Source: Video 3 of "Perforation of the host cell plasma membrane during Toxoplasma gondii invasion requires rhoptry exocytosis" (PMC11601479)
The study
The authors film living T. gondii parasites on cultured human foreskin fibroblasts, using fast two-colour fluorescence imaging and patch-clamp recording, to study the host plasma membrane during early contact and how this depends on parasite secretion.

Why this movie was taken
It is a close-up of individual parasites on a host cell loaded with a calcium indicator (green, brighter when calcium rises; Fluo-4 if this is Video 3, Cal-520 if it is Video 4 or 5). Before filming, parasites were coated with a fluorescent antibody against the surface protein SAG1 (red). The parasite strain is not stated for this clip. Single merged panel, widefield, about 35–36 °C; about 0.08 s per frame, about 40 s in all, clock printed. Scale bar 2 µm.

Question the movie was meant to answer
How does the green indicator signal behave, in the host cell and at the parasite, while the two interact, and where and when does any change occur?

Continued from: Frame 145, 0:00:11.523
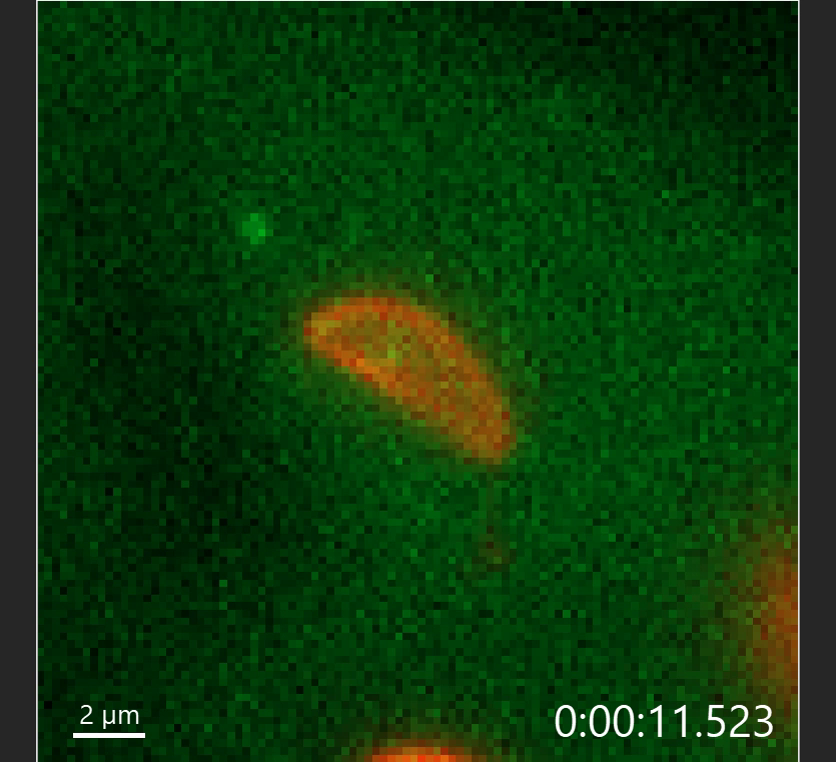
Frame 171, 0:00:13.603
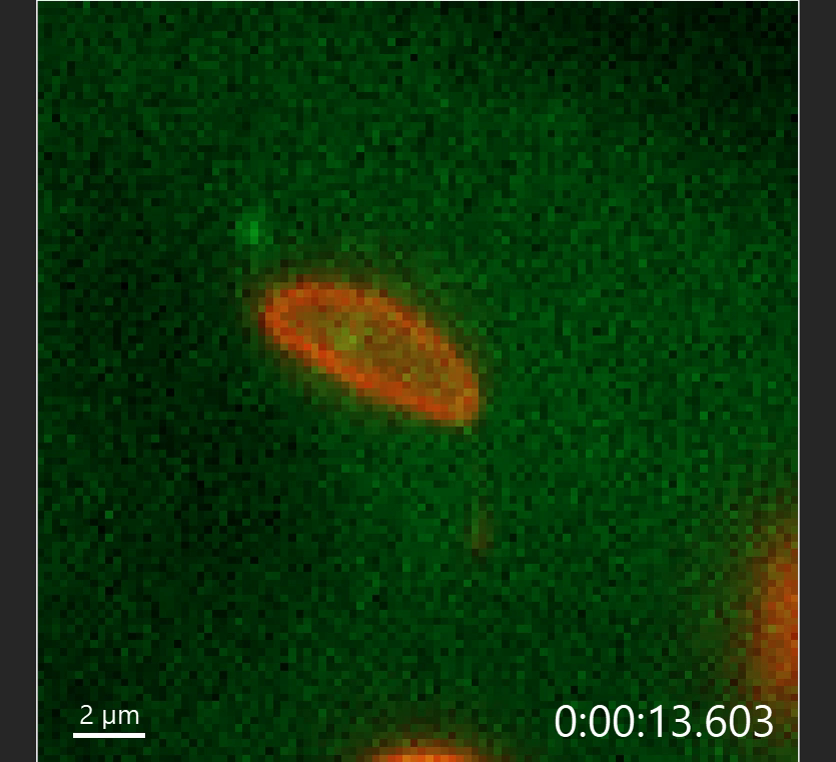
The parasite has resumed a steadier forward glide, and the fibroblast's calcium does not respond. Tip and rear both advance about 1.3-1.4 µm in 2.1 s (roughly 0.65 µm/s), faster than just before but well below the opening glide, while the long axis turns only about 8°. The actomyosin motor has therefore probably regained traction as the earlier attachment loosened.

SAG1 now forms a crisp closed rim around a dimmer interior, and the crescent looks more oval. Rolling or a change in height would explain both, and the unconstricted rim argues against entry. An indicator-channel focus in the front half, already present before the host transient, travels with the parasite, so it is probably dye in a parasite organelle rather than host calcium. The dimmer focus at the tip, which appeared only after the transient, also moves with the parasite. It therefore belongs to or adheres to the apex and is not host cytoplasm left at the old contact.

The fibroblast dims slightly further with no new focus in its cytoplasm, even at the advancing tip. Its calcium is back close to its starting level by about 12-13 s once slow bleaching is allowed for, suggesting that renewed gliding alone does not reopen the calcium source.

The SAG1-positive strand's far end now trails by nearly 4 µm and stays joined to the rear pole by a thin SAG1-positive thread, which lengthens as a tether would.

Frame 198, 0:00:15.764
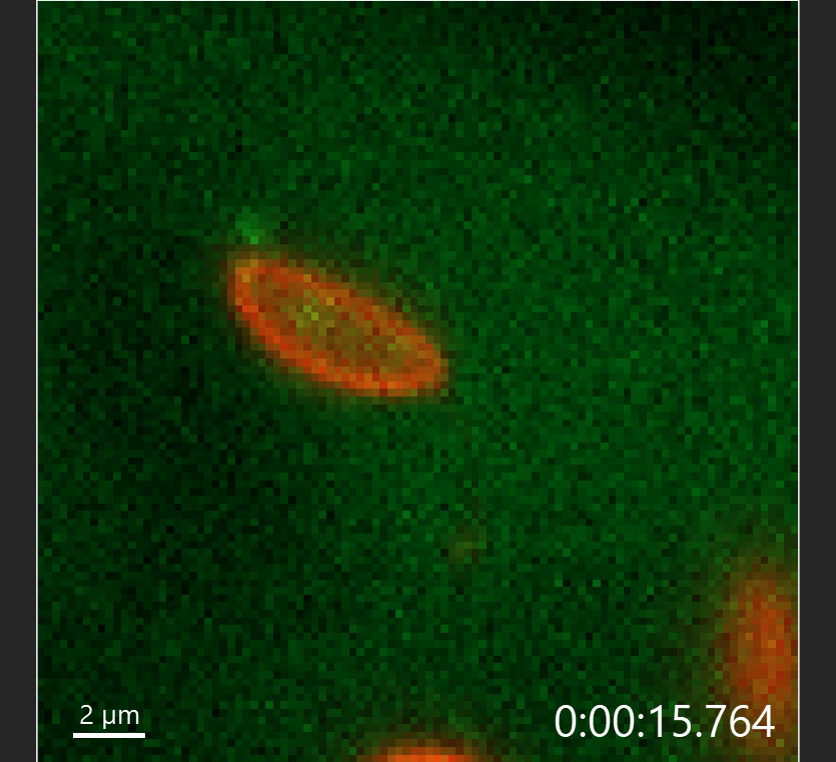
The parasite is still gliding, and it now appears to be rolling about its long axis as it goes. It advances about 1.2 µm in 2.2 s (roughly 0.6 µm/s) with almost no turn, yet its curvature reverses: the flank that was straight now bulges, while the formerly convex one flattens. A rigid crescent rotating about its length would look like this, supporting the rolling suspected earlier. In other work, helical gliding on flat surfaces includes a 180° turn about the curved long axis (PMC3906025), so the motor probably now drives partial helical gliding rather than the opening circle, although one partial roll cannot establish that.

SAG1 remains an unbroken, unconstricted rim, so entry is still not visible. The fibroblast stays near its low level with no new focus, even as the tip closes on the stationary host speck; renewed contact has not produced a second detectable calcium rise. The parasite carries its faint apical indicator focus along unchanged.

The SAG1-positive far end, now about 4.5 µm behind, wavers but no longer follows, while a faint SAG1-positive thread still joins it to the rear pole. The far end has therefore probably stuck to the host, with the parasite paying out a membrane tether behind it. The neighbouring parasite slides back into view without a calcium rise.

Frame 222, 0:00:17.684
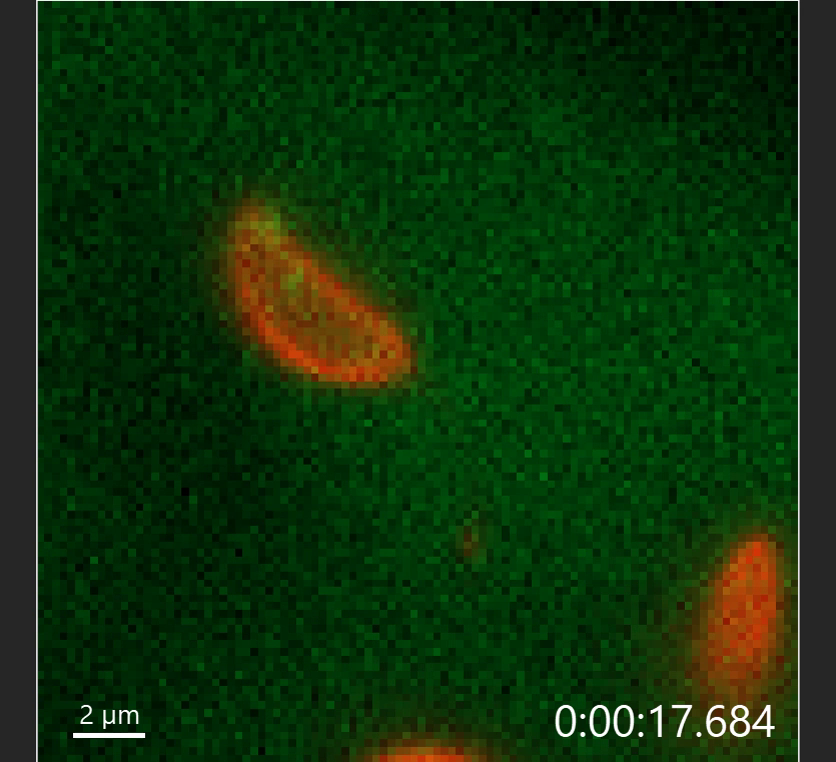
The parasite is still gliding but has begun to turn again, now toward its newly concave flank and in the opposite sense to the opening circle. Its tip advances about 1.6 µm and its rear about 1 µm in 1.9 s, and the long axis turns roughly 15°. The crescent keeps its reversed curvature, which supports a genuine roll: a rigid, curved body turned over would bend its path toward the other side. In other work, circular gliding runs counterclockwise, and helical gliding follows a clockwise arc with such a roll (PMC3906025), so the reversal fits a switch between modes.

The bright host speck, so far a fixed landmark, shifts about 0.5 µm along the parasite as the tip passes. The parasite may be pushing aside a host organelle through the membrane, though independent organelle movement is possible. The indicator signal now overlapping the tip is mostly this speck, merging with the parasite's own fainter apical focus, because the surrounding fibroblast cytoplasm stays dim.

The tip's SAG1 edge blurs at the end, more likely tilt than coat loss, and no constriction suggests entry. The SAG1-positive far end stays put, now about 5 µm behind, with its thread to the rear pole unbroken and bowed, so it remains a tether. The neighbouring parasite moves farther into view, also without a local host calcium rise.

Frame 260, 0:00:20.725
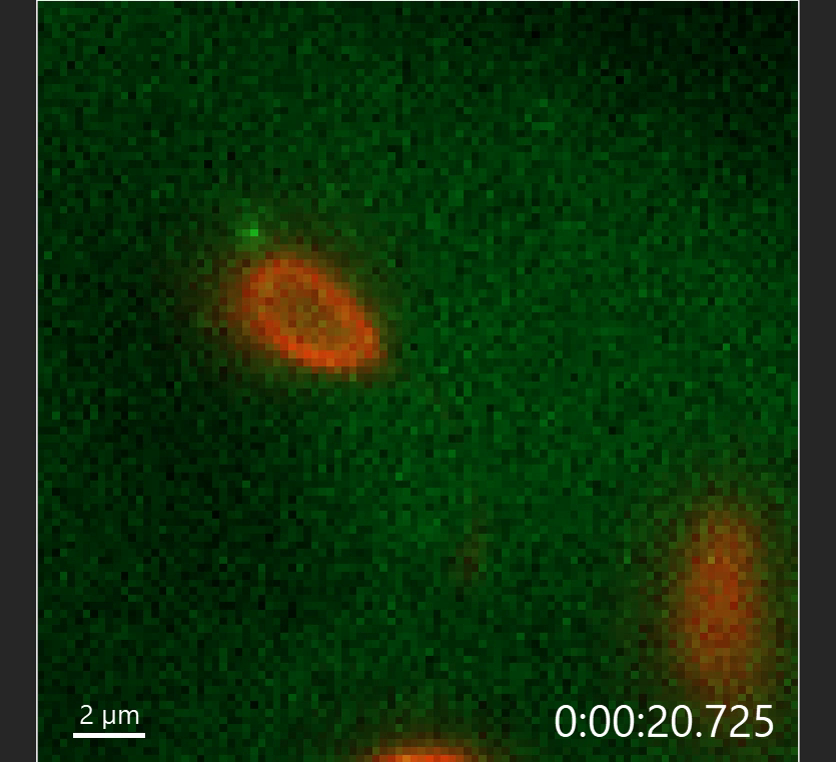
The parasite has stopped gliding and is probably tipping its apical end up, away from the host. Its in-focus SAG1 outline shortens from roughly 6.5 to 4.5-5 µm, as the front edge draws back and the rear shifts about 0.8 µm forward. A rigid crescent tilting would foreshorten like this, and the SAG1 haze around the front fits membrane out of focus. This supports the earlier reading of the tip's blur as tilt. In other work, a helical cycle ends with the apical end lifting, and tachyzoites also rise onto their posterior end to twirl (PMC3906025); no spinning is visible here, so either is possible. Entry with antibody loss at the front is not strictly excluded, though I see no constriction.

The bright speck slips back about 0.5 µm to its original place by 18.7 s, then stays put as the tip withdraws. This favours a host organelle pushed aside and released over parasite dye. The surrounding cytoplasm remains dim, so no second calcium transient accompanies the tilt.

The neighbouring parasite pivots outward and back, then blurs, probably also tilting or lifting, without a local calcium rise. The SAG1-positive strand's far end wavers in place, apparently stuck to the host, and its thread still runs to the rear pole.

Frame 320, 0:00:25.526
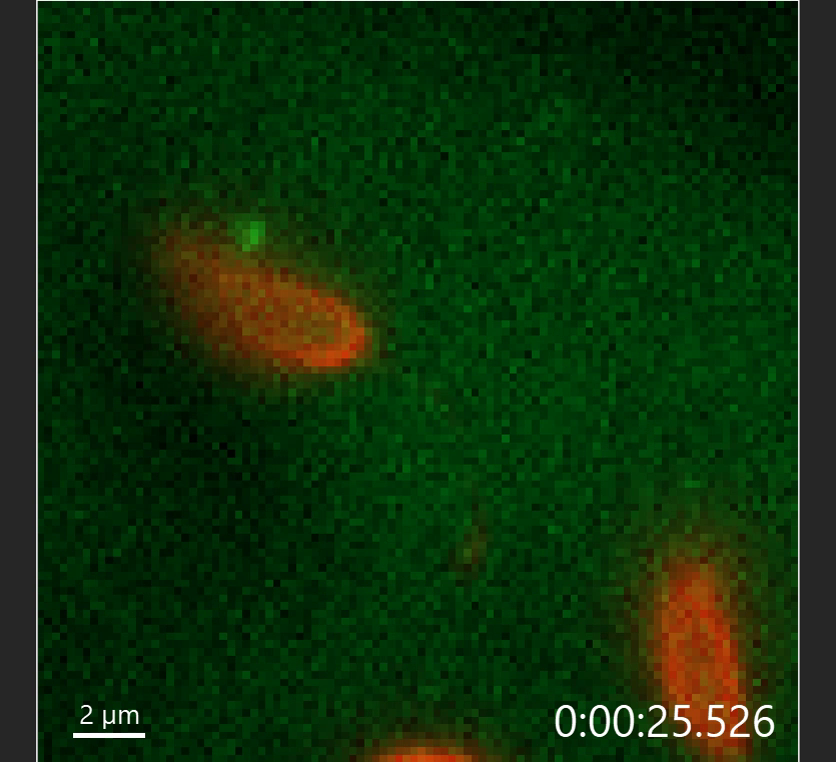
The parasite is pivoting on its rear, lowering its raised apical end back toward the host. The rear stays sharply focused and shifts only about 0.4 µm, while the front reappears as haze at about 22-23 s. By about 24 s the full crescent, roughly 6.5-7 µm, is back. This confirms tilting and makes entry with antibody loss at the front very unlikely, since the SAG1 coat is still there. The front then swings about 35° over 2.4 s toward the host speck, comes into best focus near 24.7 s and blurs again, probably lifting once more. Posterior adhesion with a sweeping apex would fit a partial twirl, or flexing at the front, but not a full rotation.

The fibroblast's calcium stays low, with no halo as the tip passes. The speck remains in place and looks slightly brighter at the end, possibly from a focus change.

The neighbouring parasite regains focus by about 22.3 s, so it has probably settled too. It then creeps about 0.8 µm without a clear host response. The SAG1-positive strand's far end only flexes in place, its thread still arcing unbroken from the parasite's rear pole.

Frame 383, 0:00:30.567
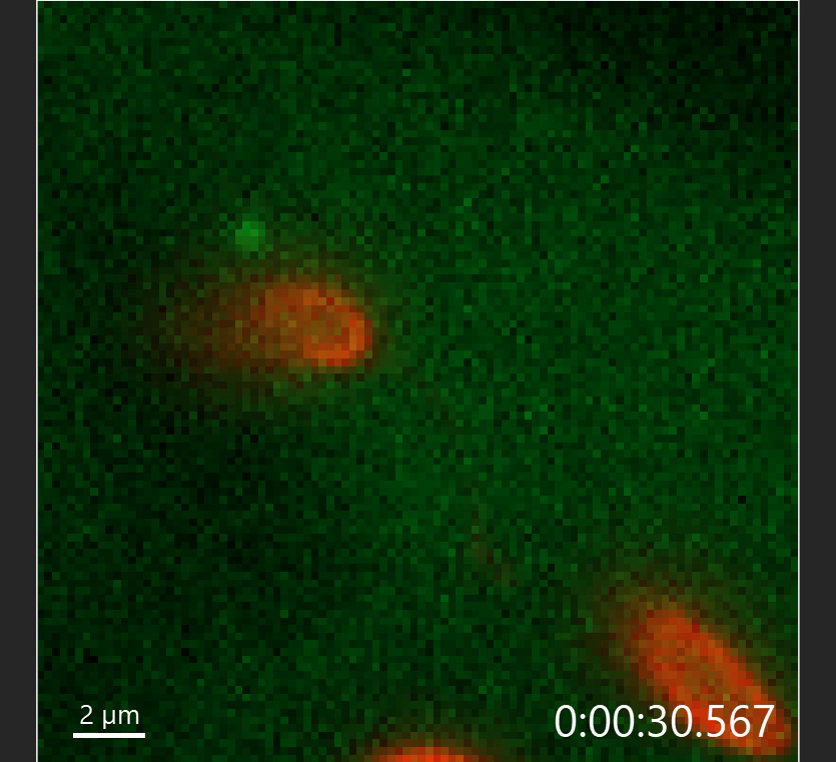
The parasite is rearing up on its posterior end again, this time almost upright. Its SAG1 outline shortens from about 6 µm to a compact oval of roughly 3-3.5 µm by 28 s and stays short until about 29 s, while the rear barely moves. The front then returns as haze, pointing about 25° away from its earlier heading, off the host speck. Adhesion is therefore probably concentrated at the rear, with the apex free to sweep. The apex goes up on one side of its arc and comes down on the other, rather than retracing its path, so circling about a tilted, posterior-anchored axis fits better than simple rocking. One such circuit does not establish twirling, because the apex is out of focus while upright.

The fibroblast's calcium stays low. With the apex raised, little apical contact is expected, so this silence tests little. The speck's earlier brightening does not persist.

The neighbouring parasite also swings repeatedly by about 20-30°, without a local calcium rise. The SAG1-positive strand's far end flexes in place, and a thin, curved SAG1-positive thread still connects it to the parasite's rear pole.

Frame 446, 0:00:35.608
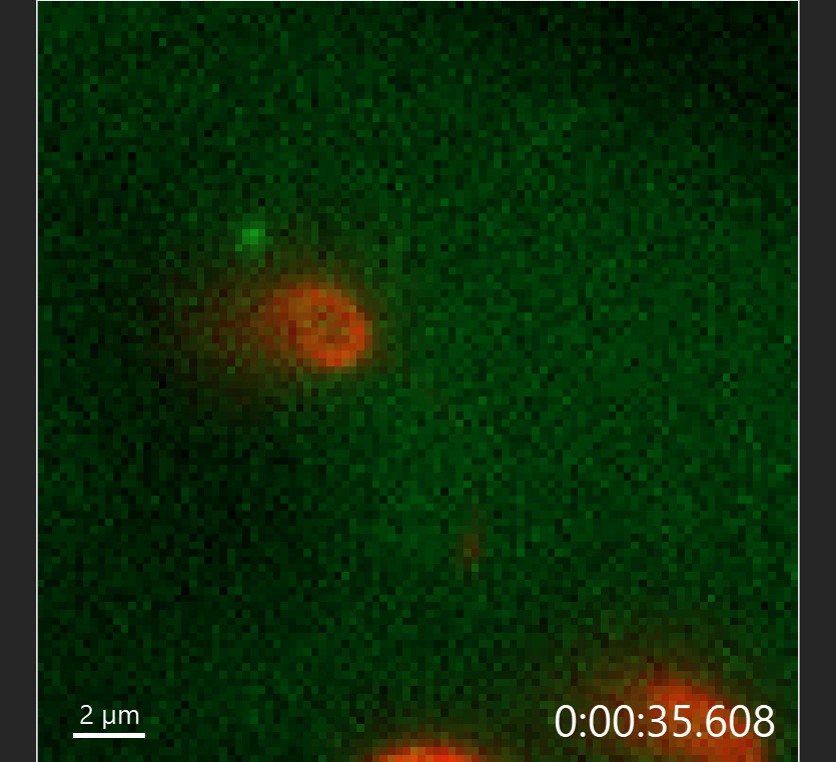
The parasite is still anchored by its rear while its apex sweeps and rears, and this now looks more like twirling than simple rocking. By about 31.4 s the front swings roughly 35-40° toward and over the host speck. It then rises until only a compact SAG1 oval of about 3 µm stays in focus, and returns as haze on the opposite flank before swinging back. This repeats the order of the previous cycle, about 6 s earlier, and runs in the same sense, opposite to the opening circular glide. In other work, twirling is clockwise and circular gliding counterclockwise (PMC3906025), so the reversed sense fits twirling about a tilted axis. The apex is hidden while upright, so a full turn is still inferred rather than seen. Twirling is thought to use the same actomyosin motor as gliding.

The fibroblast's calcium stays low, even when the apex passes over the speck, which remains in place.

The neighbouring parasite pivots and blurs, probably also rearing, without a local calcium rise. The SAG1-positive strand's far end folds into a shorter spot, still joined to the rear pole by its thin thread.

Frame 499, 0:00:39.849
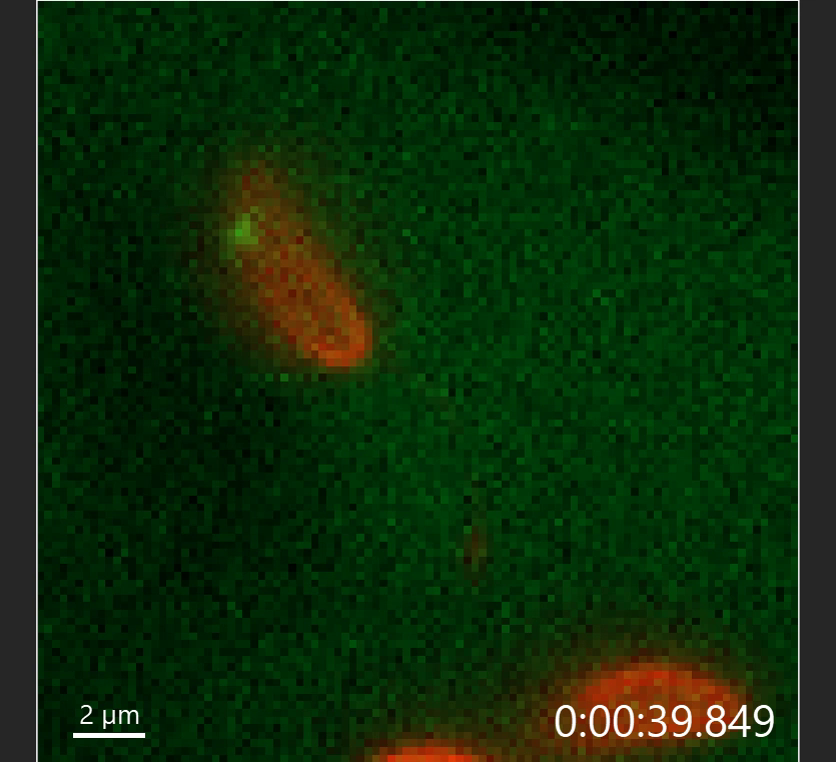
The parasite completes another posterior-anchored sweep, which strengthens the case for twirling. Its rear stays within about half a micrometre while the apex descends into focus by about 37.8 s, restoring the full 6.5-7 µm crescent. The apex then sweeps across the host speck, turning the long axis by roughly 45° or more in 4.2 s, and blurs at the end as though rising again. The apex comes lowest near 24.7, 31 and 37.7 s, a cycle of 6-7 s, and each circuit runs in the same sense. The hidden upright phase means a full turn is inferred rather than watched.

The fibroblast's calcium shows no new halo even with the apex lowered, a fairer test than when it was raised, though contact itself is not visible. The single early transient therefore did not recur and was not followed by visible entry: SAG1 still encloses the parasite without constriction. That fits an abortive breach that resealed, but store release remains possible. Failure to enter is also what loss of rhoptry discharge would predict, if this parasite lacks NdP1.

The neighbour also settles back into focus without a local calcium rise, and the SAG1-positive strand, stuck at its far end, still runs as a thread to the parasite's rear pole.

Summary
A *Toxoplasma* tachyzoite crawls over a fibroblast using its actomyosin motor and surface adhesins. The host keeps cytosolic calcium low, so a local rise reports entry through its membrane or release from stores. This is probably Video 2, not Video 3: an NdP1-depleted parasite on a Fluo-4-loaded host. It is the only one of the study's five clips without entry, and it sits second in the file series. NdP1 belongs to a protein group required for rhoptry exocytosis (PMC9670195).

The parasite first glides in a circle at about 1.5-2 µm/s, then brakes by about 3.4 s. At 3.92 s host calcium rises beside its leading, probably apical, end. A clear rise reaches 10 µm by 4.3 s and nearly the whole visible cell by 4.7 s. It peaks everywhere at about 5.4-5.9 s, halves by 8.2-9 s and is near baseline by about 12-13 s, probably through pumping and dilution. Slow bleaching, about 0.7% per second, explains the final level below the start.

From about 10 s the parasite glides again, more slowly, rolls, and by 20.7 s tilts up. It then stays anchored at its rear, its apex circling in a probable twirl with a 6-7 s cycle. SAG1 encloses it without constriction throughout, so no entry is visible. A mobile neighbour glides and pivots, while a third parasite at the edge barely moves.

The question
The movie clearly shows when and where: one host transient, absent at 3.68 s, present beside the leading end at 3.92 s, growing through 4.72 s, peaking near 5.6 s and fading through about 12 s. No second rise appears through 39.8 s, including when the lowered apex passes the host speck. Beside the study's four invading clips, this transient is larger, wider and longer: about 4 s wide at half height near the contact against 0.6-1.6 s, although cells and dyes differ.

At the parasite, signal over the body rises and falls with the host's, so underlying host light could explain it. A separate dim focus is resolved at the tip from about 8 s and travels with the parasite until about 18 s. The invading clips also show apical dots, generally brighter. Its origin (host dye, adhering material or parasite calcium) is unresolved. The local onset fits a brief membrane breach caused by apical secretion, but store release would look similar, and the fast spread leaves room for it. Neither secretion nor membrane conductance is visible here.

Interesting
1. The parasite brakes about 0.5 s before host calcium rises. Firm apical attachment may precede the event that opens the calcium source. The order is fairly certain here, the cause is not, and this is one event. Aligning many events by speed, with and without external calcium, in NdP1-depleted and normal parasites would test it.

2. A strong, prolonged transient is followed by gliding and probable twirling instead of entry. If NdP1 is depleted, either some rhoptry discharge remains or the host can be perturbed without it, and a source that closes late would explain the slow decay. In electrical recordings, parasites lacking the junction protein RON2 also generate conductance transients without invading (PMC12549902), so a transient alone does not commit the parasite to entry. Confidence is moderate for 40 s of filming. A rhoptry-injection reporter, with host stores emptied or external calcium removed, would test this.

3. A SAG1-positive strand, visible before the transient, sticks at its far end near where the rear paused and stays joined to the rear pole by a thin thread that lengthens to about 5 µm as the parasite moves off. It is probably a membrane tether drawn from the trail that gliding parasites leave. Its continuity is clear, its origin uncertain. A second membrane label, electron microscopy and mutants in ROM4 (an adhesin-cleaving protease) would test this.

